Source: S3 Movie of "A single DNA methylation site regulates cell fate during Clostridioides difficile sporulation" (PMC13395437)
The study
The authors examine how a DNA methyltransferase, CamA, affects sporulation in this anaerobic gut bacterium, and how activation of the early sporulation sigma factor σF relates to what cells do next. Sporulation starts with an asymmetric division into a small forespore and a larger mother cell; σF is the earliest-acting sporulation-specific sigma factor.

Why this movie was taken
It shows a mutant lacking σF (sigF–), filmed for comparison with wild type and sigE– (lacking the next sigma factor, σE). A sporulating culture was moved to nutrient-rich medium on a 1.5% agarose pad in a sealed anaerobic chamber and imaged at 37 °C. Left panel: FM 4-64 membrane stain, in gray. Right panel: the same field, phase contrast merged with FM 4-64 in cyan. The methods give one image every 2.5 min; the movie has 63 frames, so probably about 2.6 h. No clock or scale bar is visible in the frames supplied.

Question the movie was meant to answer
What do sporulating cells without σF do after return to nutrient-rich conditions, including those that have already divided asymmetrically?

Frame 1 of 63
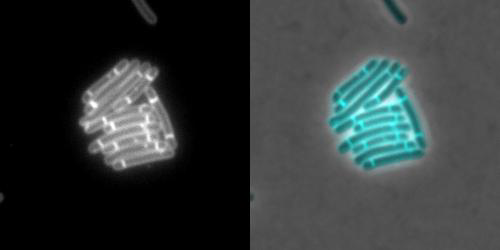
These *C. difficile* rods have entered sporulation and built polar septa, but without σF they cannot start the forespore program. Normally, Spo0A drives asymmetric division, σF switches on in the small forespore, and σE then becomes active in the mother cell, although in *C. difficile* σE activity is partly independent of σF (PMC3789829). Together these factors lead to engulfment, in which the mother cell's membrane wraps around the forespore, and later to a dormant spore. Septation itself does not need σF, so this mutant separates dividing asymmetrically from what σF does afterwards.

In the packed cluster, many cells carry a bright FM 4-64 band close to a pole, where two apposed membranes double the dye signal and cut off a small compartment. At least six cells, one along each flank and others in the horizontal and diagonal stacks, appear to have septa near both poles. Such two-ended (disporic) cells are known from *C. difficile sigF* and *sigE* mutants, as in *Bacillus subtilis* (PMC3789829), and probably arise because nothing blocks the second polar site. The septa look flat, with no clear engulfing membrane and no phase-bright spore. The lone rod nearby shows no septum in its visible part.

Rich medium now asks whether either compartment can resume growth, and whether a polar septum prevents that. One frame cannot yet show which cells are alive or growing.

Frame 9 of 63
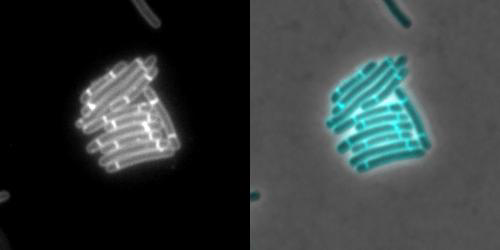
Some of these σF-less cells have begun growing again during roughly the first 20 min, and the polar septum does not prevent it. The outermost rod at the bottom of the cluster has kept its single FM 4-64 band near one pole, yet its mother cell has lengthened by perhaps a tenth or more while its small polar compartment is almost unchanged. Gradual elongation without engulfment suggests the mother cell has resumed wall synthesis and not continued sporulation. The upper rods also slide past one another and extend beyond the old cluster edge.

Most cells with septa near both poles behave differently: the central compartments of the two flank cells do not lengthen, and the upper-left one shortens slightly. One rod in the middle of the horizontal stack may be an exception, since the span between its two bands grows by nearly a tenth. In *C. difficile sigF* and *sigE* mutants, DNA stains strongly in the small compartments and only diffusely in the mother cell (PMC3789829), so the centers may be short of DNA. That is a possible explanation only, because DNA is unlabelled here.

The two isolated rods extend farther into view, consistent with growth, but their hidden ends leave drift possible. No septum has disappeared and no lysis is evident.

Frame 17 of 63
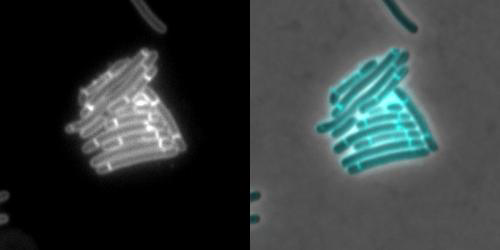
Two outcomes are now diverging in these σF-less cells: many mother cells keep growing, while the center of one two-septum cell has probably lysed. About 30 min in, within a single 2.5-min step, the uppermost rod of the horizontal stack loses the phase-dark look of a full cytoplasm between its two polar septa. Both end compartments stay dark, and bright FM 4-64-stained material, probably collapsed membrane, appears beside one septum and persists. Such speed fits sudden loss of envelope integrity better than gradual wasting, and the septa probably sealed off the survivors. The outer septum loses its double-membrane brightness at the same moment, as expected if only one living membrane remains there. Crowding obscures the exact rupture site.

The surviving end compartments are not inert: the longer one on the outer side has lengthened by roughly a third since the start. The lower rods keep elongating, and a diagonal rod pushes its polar compartment well out of the cluster, so engulfment is still absent but growth continues despite polar division.

The upper-left two-septum cell still fails to lengthen and its membrane becomes spotty, perhaps an early sign of decline, although it remains phase-dark.

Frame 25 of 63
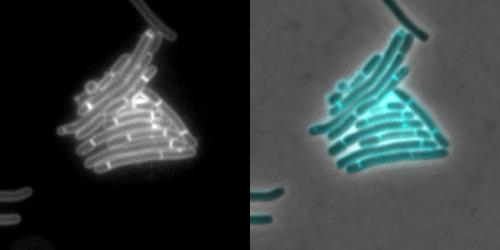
The upper-left cell with two septa now fails in its middle, which strengthens the case that such central compartments cannot sustain themselves. By about 45 min a small bulge forms beside one septum. At about 50 min the central compartment becomes thin and pale in phase, and the bulge is now a membrane-bounded sphere wider than the rod. Probably the wall gave way locally and turgor pushed protoplast out, so the membrane rounded up. The sphere is phase-dark at first, as expected if it holds cytoplasm, but fades to background by about 60 min while its membrane persists, so it has probably leaked. Dark compartments remain at both ends, presumably sealed by the septa. The right-flank two-septum cell stays dark, but the span between its septa still does not lengthen.

Single-septum mother cells keep growing. By about 60 min the lowest rod has what looks like a new FM 4-64 crossband, well away from both poles and from its old polar septum. That position suggests vegetative division rather than a second polar septum, although a neighbouring rod lies close by. Its polar compartment is also slowly lengthening, by about a quarter since the start. The diagonal rod keeps advancing with its polar compartment still attached, and isolated rods keep extending into view.

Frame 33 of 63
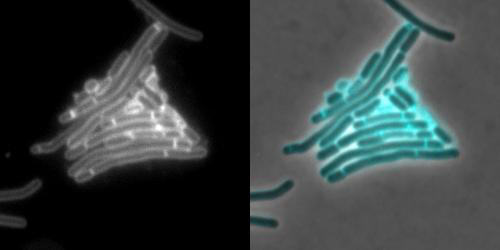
More two-septum cells now fail in the same way, so lack of growth between two polar septa again precedes loss of the central compartment. At about 72 min, within a single 2.5-min step, the right-flank cell's center, whose length had not changed since the start, loses its phase-dark cytoplasm and leaves bright, irregular FM 4-64-stained membrane, while both end compartments stay dark. That speed suggests lysis, with the septa acting as seals. At about 75 min a nearby diagonal rod, also with a septum toward each end, loses its center: a phase-dark rounded body, probably extruded protoplast, appears for one image and is replaced by crumpled membrane. A center lacking chromosomes could not renew its envelope proteins, but this remains a guess.

Two bands do not always mean failure. The span between the bands of one rod in the middle of the horizontal stack has lengthened by more than half since the start and stays dark.

Single-septum mother cells also keep growing. The segments flanking the lowest rod's newer crossband extend, supporting vegetative division, and its polar compartment, still unengulfed, is now about half longer than at the start. The long diagonal rod pushes farther out and bends, its polar compartment still dark and unengulfed.

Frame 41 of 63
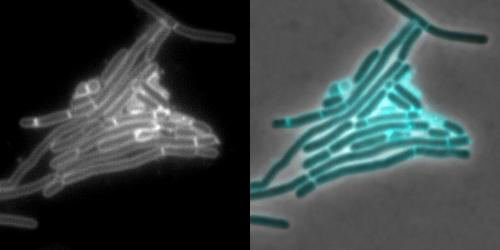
Growth is becoming vegetative in the surviving mother cells, while compartments that fail still do so abruptly. Between about 80 and 100 min, both segments of the lowest rod lengthen by roughly a third, and the rod begins to bend at the crossband between them. A second polar septum would not explain such balanced growth, so this supports vegetative division. Its polar compartment lengthens more slowly, by nearly a fifth. The rod projecting from the left flank behaves similarly: its bright polar septum persists as a mid-cell crossband becomes distinct, and the segment between them keeps extending.

By about 88 min, another non-growing center between two septa, in the lower stack, completes its loss: its span, already paler than its ends, opens into a phase-bright gap beside collapsed FM 4-64-stained membrane, probably lysis. At about 100 min, a second membrane pocket, still partly phase-dark, appears within 2.5 min beside the ruptured upper-left cell's sphere, so its remains are still unstable.

End compartments left by these failures are regrowing. The two from the centrally lysed rod and the right-flank cell, now swung side by side, stay dark and lengthen clearly, as do both end compartments of the upper-left cell. Sealed compartments therefore keep intact envelopes and can synthesize wall, presumably because they hold chromosomes.

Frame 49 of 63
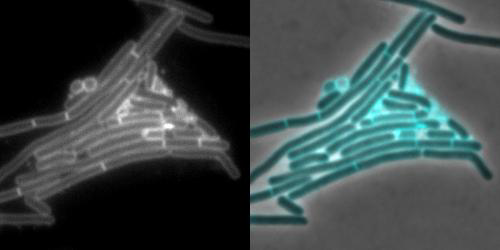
The surviving σF-less cells are now cycling vegetatively: they divide, and some daughters come apart. In the lowest rod, a crossband appears by about 108 min and brightens within 5 min, near the middle of the segment between the polar septum and the earlier crossband, while at that earlier crossband a phase-bright cleft opens by about 115 min. A similar new band appears in the upper stack by about 118 min. Near the top, two cells joined at a septum part at about 113–118 min and slide past each other, probably after peptidoglycan hydrolases split the shared wall.

The lowest rod's polar compartment, about twice its original length, swings on its septum, keeps lengthening, and looks nearly detached. Growth of neighbours could drive the swing, but not the lengthening. The end compartments from the lysed two-septum cells lengthen too: one from the centrally lysed rod has roughly tripled since its center failed. Regrowth of forespore-sized compartments is therefore common here, presumably because they received or completed a chromosome.

The lysed cells' membranes keep rearranging; no further lysis is clear.

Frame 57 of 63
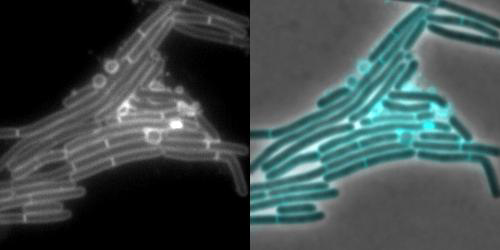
The surviving σF-less cells have moved into a second round of vegetative division, with older septa splitting while new ones form. The lowest rod's newest septum holds until about 133 min, then the daughters part by about 138 min and slide past each other with rounded poles. Peptidoglycan hydrolases probably complete the split, and growth pressure then pushes the daughters apart. As they part, one daughter forms a new crossband. At the top, another cell swings free at about 130 min and joins the isolated rods.

Polar compartments now behave as independent cells. The lowest rod's comes free at about 120–123 min, lies flat against an incoming rod and lengthens by perhaps another quarter. In the lower stack, the left end compartment of the two-septum cell whose center lysed has grown about fivefold, and at about 130 min a faint crossband appears near its middle and soon brightens. A compartment cut off as a forespore can thus divide, which makes a complete chromosome likely, although DNA is unlabelled. No engulfment is visible.

In the stack's lysed region, a collapsed membrane pocket rounds into a sphere by the last image, probably membrane resealing. A neighbouring body becomes intensely FM 4-64-stained, perhaps another dying compartment or collapsed membrane.

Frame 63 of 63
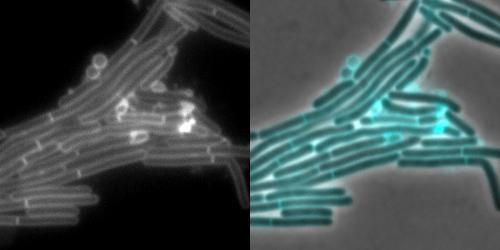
The surviving σF-less cells keep growing and separating through the end of the movie, at about 155 min, so for them polar division was not a point of no return. In the diagonal stack, a septum persists until about 148 min; by about 153 min its daughter has a rounded pole and is sliding past neighbours. In the lower stack, aligned ends slide into a staggered arrangement, and crossbands persist in nearby rods. The compartment once at the lowest rod's pole, now a free cell beside the formerly isolated rods, lengthens by about another third and is roughly four times its starting length. The end compartments from lysed two-septum cells remain dark, full rods.

Lysed cells show no recovery. The newly rounded pocket flattens between rods by about 142 min and stays deformed, so its earlier rounding was not stable; it probably lacks a supporting wall. The intensely stained body is pushed against other collapsed membrane, favouring debris.

Across the movie, no cell visibly completes engulfment or makes a phase-bright spore. Single-septum mother cells often regrow. Of seven rods that seemed to have septa at both ends, five lost their centers, one center never lengthened, and one grew. Missing chromosomes remain an untested explanation.

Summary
Sporulating *C. difficile* divides asymmetrically; σF then normally starts the forespore program, leading through σE to engulfment. These cells lack σF, so they build polar septa (frame 1) but never visibly engulf or form a phase-bright spore. Within about 20 min of the start, single-septum mother cells were elongating with their polar septa still in place. New septa away from the poles appeared from about 60 min, and the balanced growth on either side of them indicated vegetative division. Daughters were separating by about 115 min, with further rounds continuing to 155 min.

Other compartments failed abruptly, and the clear failures were in cells with septa near both poles. Five such cells lost their non-growing centers, at about 30, 50, 72, 75 and 88 min, while their end compartments stayed phase-dark, probably sealed by the septa. Those end compartments then regrew, and one divided. The lowest rod's polar compartment also lengthened, slowly at first, came free at about 120 min and reached about four times its starting length. Return to nutrients thus produced regrowth or death, apparently depending partly on how the cell had divided.

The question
Without σF, many cells that have already divided asymmetrically return to vegetative growth. The lowest rod shows this best: a polar septum in frame 1, elongation by frame 17, a new crossband by frame 33, and further division by frames 49–63. Forespore-sized compartments can return to growth as well (frames 41–63). A minority of compartments lyse, mostly the centers of two-septum cells (frames 17–41). The movie answers clearly that a polar septum alone does not commit these cells to sporulation. It answers only partly how often each fate occurs, because crowding and cells leaving view prevent counting. A second sigF– replicate also shows a two-septum center lysing while its end compartments survive and grow. Any role for σF in preventing regrowth needs the wild-type and sigE– movies.

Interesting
First, five of about seven two-septum cells lost their centers without those centers having lengthened, one center stayed static, and one apparently grew by more than half. The doomed centers may lack a chromosome; in *C. difficile sigF* mutants, DNA stains strongly in the small compartments and diffusely in the mother cell (PMC3789829). The pattern is well supported, though crowding makes the exception less certain; the cause is a guess. A DNA stain or labelled chromosomal locus, with counts of one- and two-septum cells, would test it.

Second, forespore-sized compartments regrew. The lowest rod's was unchanged for 20 min, then lengthened slowly and later faster. One left by a lysed two-septum cell grew about fivefold and formed a crossband near its middle at about 130 min. They may have needed to complete a chromosome or rebuild growth machinery. I am confident of the growth in several compartments, less so of how common it is. Sparse cells with a DNA label, or a block in chromosome translocation, would help.

Third, membrane spheres beside the ruptured upper-left cell persisted from about 50 min to the end. The first was phase-dark for several minutes and then paled, and the second, at about 100 min, began partly dark, so they probably carried cytoplasm out and then leaked. Persistence is clear, viability doubtful. A fluorescent D-amino acid wall label and a cytoplasmic reporter would show whether they have wall or contents.

